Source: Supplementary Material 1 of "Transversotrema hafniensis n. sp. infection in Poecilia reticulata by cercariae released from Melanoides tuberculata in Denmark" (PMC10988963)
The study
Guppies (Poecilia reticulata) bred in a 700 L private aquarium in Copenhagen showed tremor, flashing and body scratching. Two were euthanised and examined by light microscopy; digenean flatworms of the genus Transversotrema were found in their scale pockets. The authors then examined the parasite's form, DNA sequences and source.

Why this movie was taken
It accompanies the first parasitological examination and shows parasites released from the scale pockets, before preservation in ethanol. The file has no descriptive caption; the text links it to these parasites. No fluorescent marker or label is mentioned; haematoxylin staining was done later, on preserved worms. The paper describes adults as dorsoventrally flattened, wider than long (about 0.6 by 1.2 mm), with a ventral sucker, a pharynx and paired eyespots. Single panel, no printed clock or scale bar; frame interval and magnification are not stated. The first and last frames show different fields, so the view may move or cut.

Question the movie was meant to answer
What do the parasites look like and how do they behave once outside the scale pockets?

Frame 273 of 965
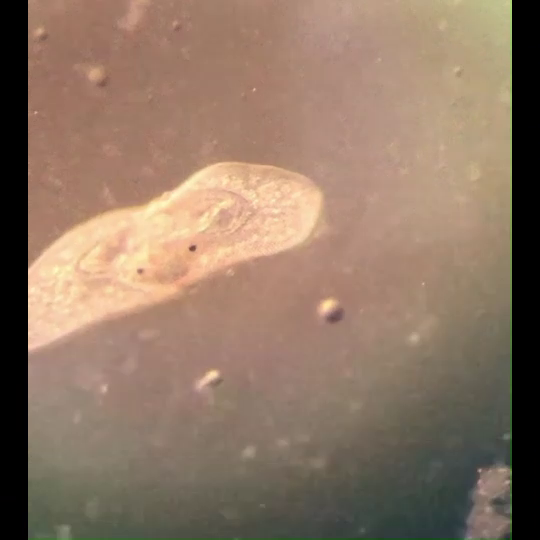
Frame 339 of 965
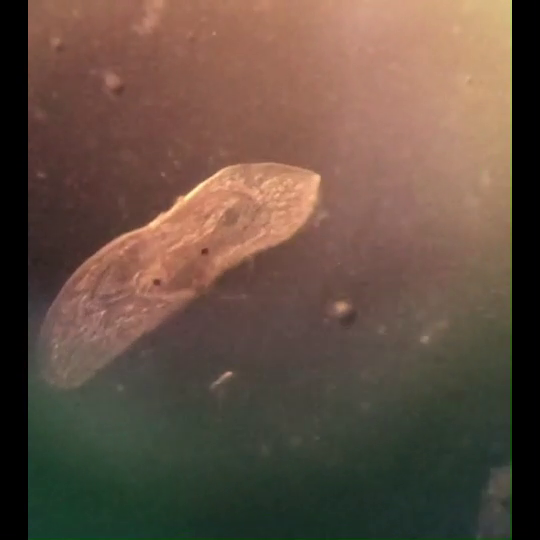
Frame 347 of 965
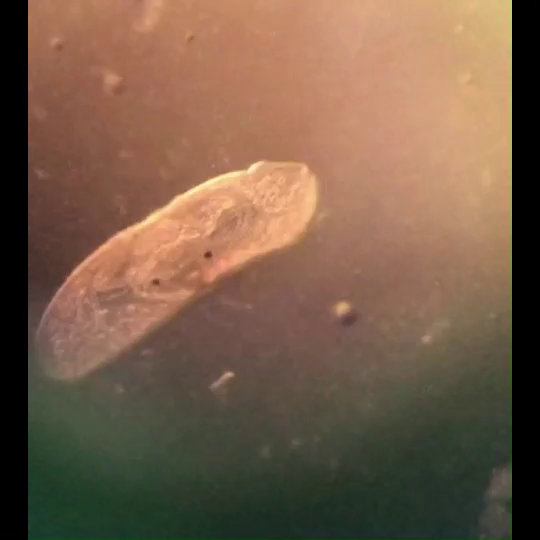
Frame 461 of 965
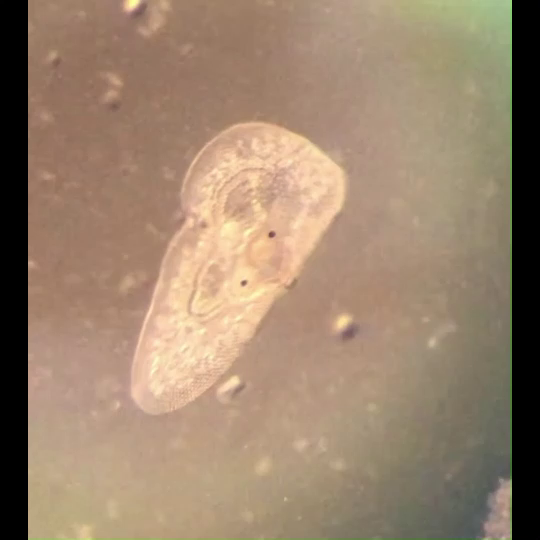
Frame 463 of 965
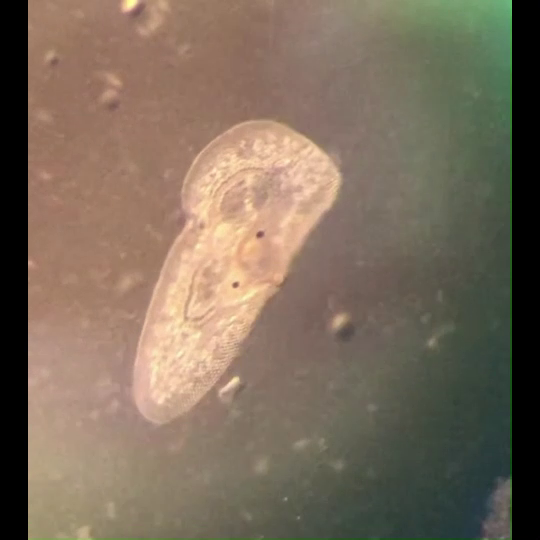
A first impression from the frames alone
Successive contraction cycles turn the fluke mostly in one direction, with little travel. Over about four spread-compact-spread cycles the eyespot line turns by roughly 50 degrees, mostly in the same sense, while the two nearby particles keep nearly the same alignment (until the rod is picked up near the end). Eyespot advance, in contrast, mostly reverses at each re-spread. So strokes that cancel for translation do not cancel for rotation. The same wing tends to lead re-spreading, and unequal timing of the two wings probably biases the turn. Inference: in a scale pocket, this asymmetry could reorient or steer the worm. A passive alternative is unequal drag or adhesion of one wing to the substrate.

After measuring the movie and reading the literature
A fish-scale fluke turns as it pulses
One flatworm freed from a guppy's scales turned about 50 degrees on the slide over four cycles of spreading and bunching up, but none of the four other filmed worms that were measured did the same, and the cause is unknown.

The proposed cause of this turn did not survive testing, and the turn was seen in one worm only. Two of the five worm views measured barely move; of the three that pulse, one turns strongly, one drifts about 9 degrees the other way on screen and one shows no sustained turn. Those two make weaker strokes or are folded, so they are imperfect tests.

Transversotrema is a flat fluke, wider than long, living beneath fish scales. In the enlarged clip one freed worm repeatedly spreads its two lateral wings and draws them in. Its turn is real. Both eyespots were followed in every decoded frame: the line between them turned 52 degrees after background correction, while lines between fixed particles changed by 1 to 3 degrees. A still worm tracked in the same way stayed within 1 degree. The outline's long axis agrees, with steps of 13 to 16 degrees at four of four successive full spreads.

The description needs narrowing. Steps are less even by the eye line (8 to 19 degrees) and uneven in the compact phase (6, 13 and 3 degrees). The motion is a ratchet: 84 degrees forward and 35 back. Travel is only partly cancelled: half to four-fifths of each eyespot advance is lost on re-spreading, but the body centroid still moved a fifth of the spread width in three cycles.

What causes the turn is untested or unsupported. The lower wing re-extends first in three of four strokes and the upper contracts first in three of four, but turn size does not follow the lag and turning rate is nearly uncorrelated with the wing difference. Pivots between full spreads lie toward the upper wing in three of three intervals, though one lies far behind the eyes. Within strokes neither wing tip is fixed, and the upper one is clearly stiller in only three of six. An active asymmetric stroke and unequal adhesion or drag remain about equally likely. Contact with a nearby rod could influence later cycles but cannot explain the first, when the turn had already begun.

The paper says only 'waving body and ventral sucker movements'; Figs 1 and 2 are static and Supplements 2 to 4 are trees. That asymmetric cycles rotate a crawling body is known from a soft robot. What remains new is a measured turn in a single worm on a slide. Steering within a scale pocket is speculation.

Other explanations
1. Passive bias: unequal drag, sucker or wing adhesion, uneven liquid depth. For: pivots on the upper-wing side at full spread; flat preparation; the other worms do not turn alike. Against: neither tip is fixed within strokes. Grip by the sucker was not measured. About 0.45.
2. Camera or stage rotation, or flow. Against: background changes 1-3 deg and particles keep their spacing. About 0.02.
3. Eyespots shifting in soft tissue. Explains some back-and-forth wobble; against for the net turn: outline axis agrees. About 0.02.
4. Wing lag sets the turn. Signs are fairly consistent, sizes are not. About 0.15, as one form of the active account.
5. Contact with the rod. The lower wing tip comes close to it from about frame 371 and it is carried along after about 521. Against: the eye line had already turned more than 10 deg by about frame 309. It may affect later cycles.

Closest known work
Nearest opened on this animal: PMC10988963 (source). Same movie, 'waving body'; it does not mention turning.
Nearest opened on principle: PMC12147391, a limbless crawling robot in which cyclic asymmetric actuation with friction gives on-the-spot rotation. Same: repeated asymmetric cycles rotate a body. Differs: engineered, elongated.
PMC11879593 (opened): planarians turn, elongate or contract by stimulated region. Differs: response to a stimulus, elongated flatworm.
PMC10256736 and PMC8904377 (not opened): swimmer models, leads only.
Left as new: a measured turn per cycle in one Transversotrema worm. Searches on the genus found only the source paper; older non-open literature was out of reach.

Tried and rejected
Rejected: camera rotation, eyespot-only deformation, looped frames. Not supported: lag sets turn; one wing pinned within strokes. Failed repeats: clip 1 worm A, clip 4 worm. Clip 3: cut at about 635, so later eye-track values in a check are invalid and not used; only one of its two worms could be measured. Clip 4 was measured from 661, not from its start. Worm A width trace too noisy to count cycles. Frame interval unknown, so no speeds.

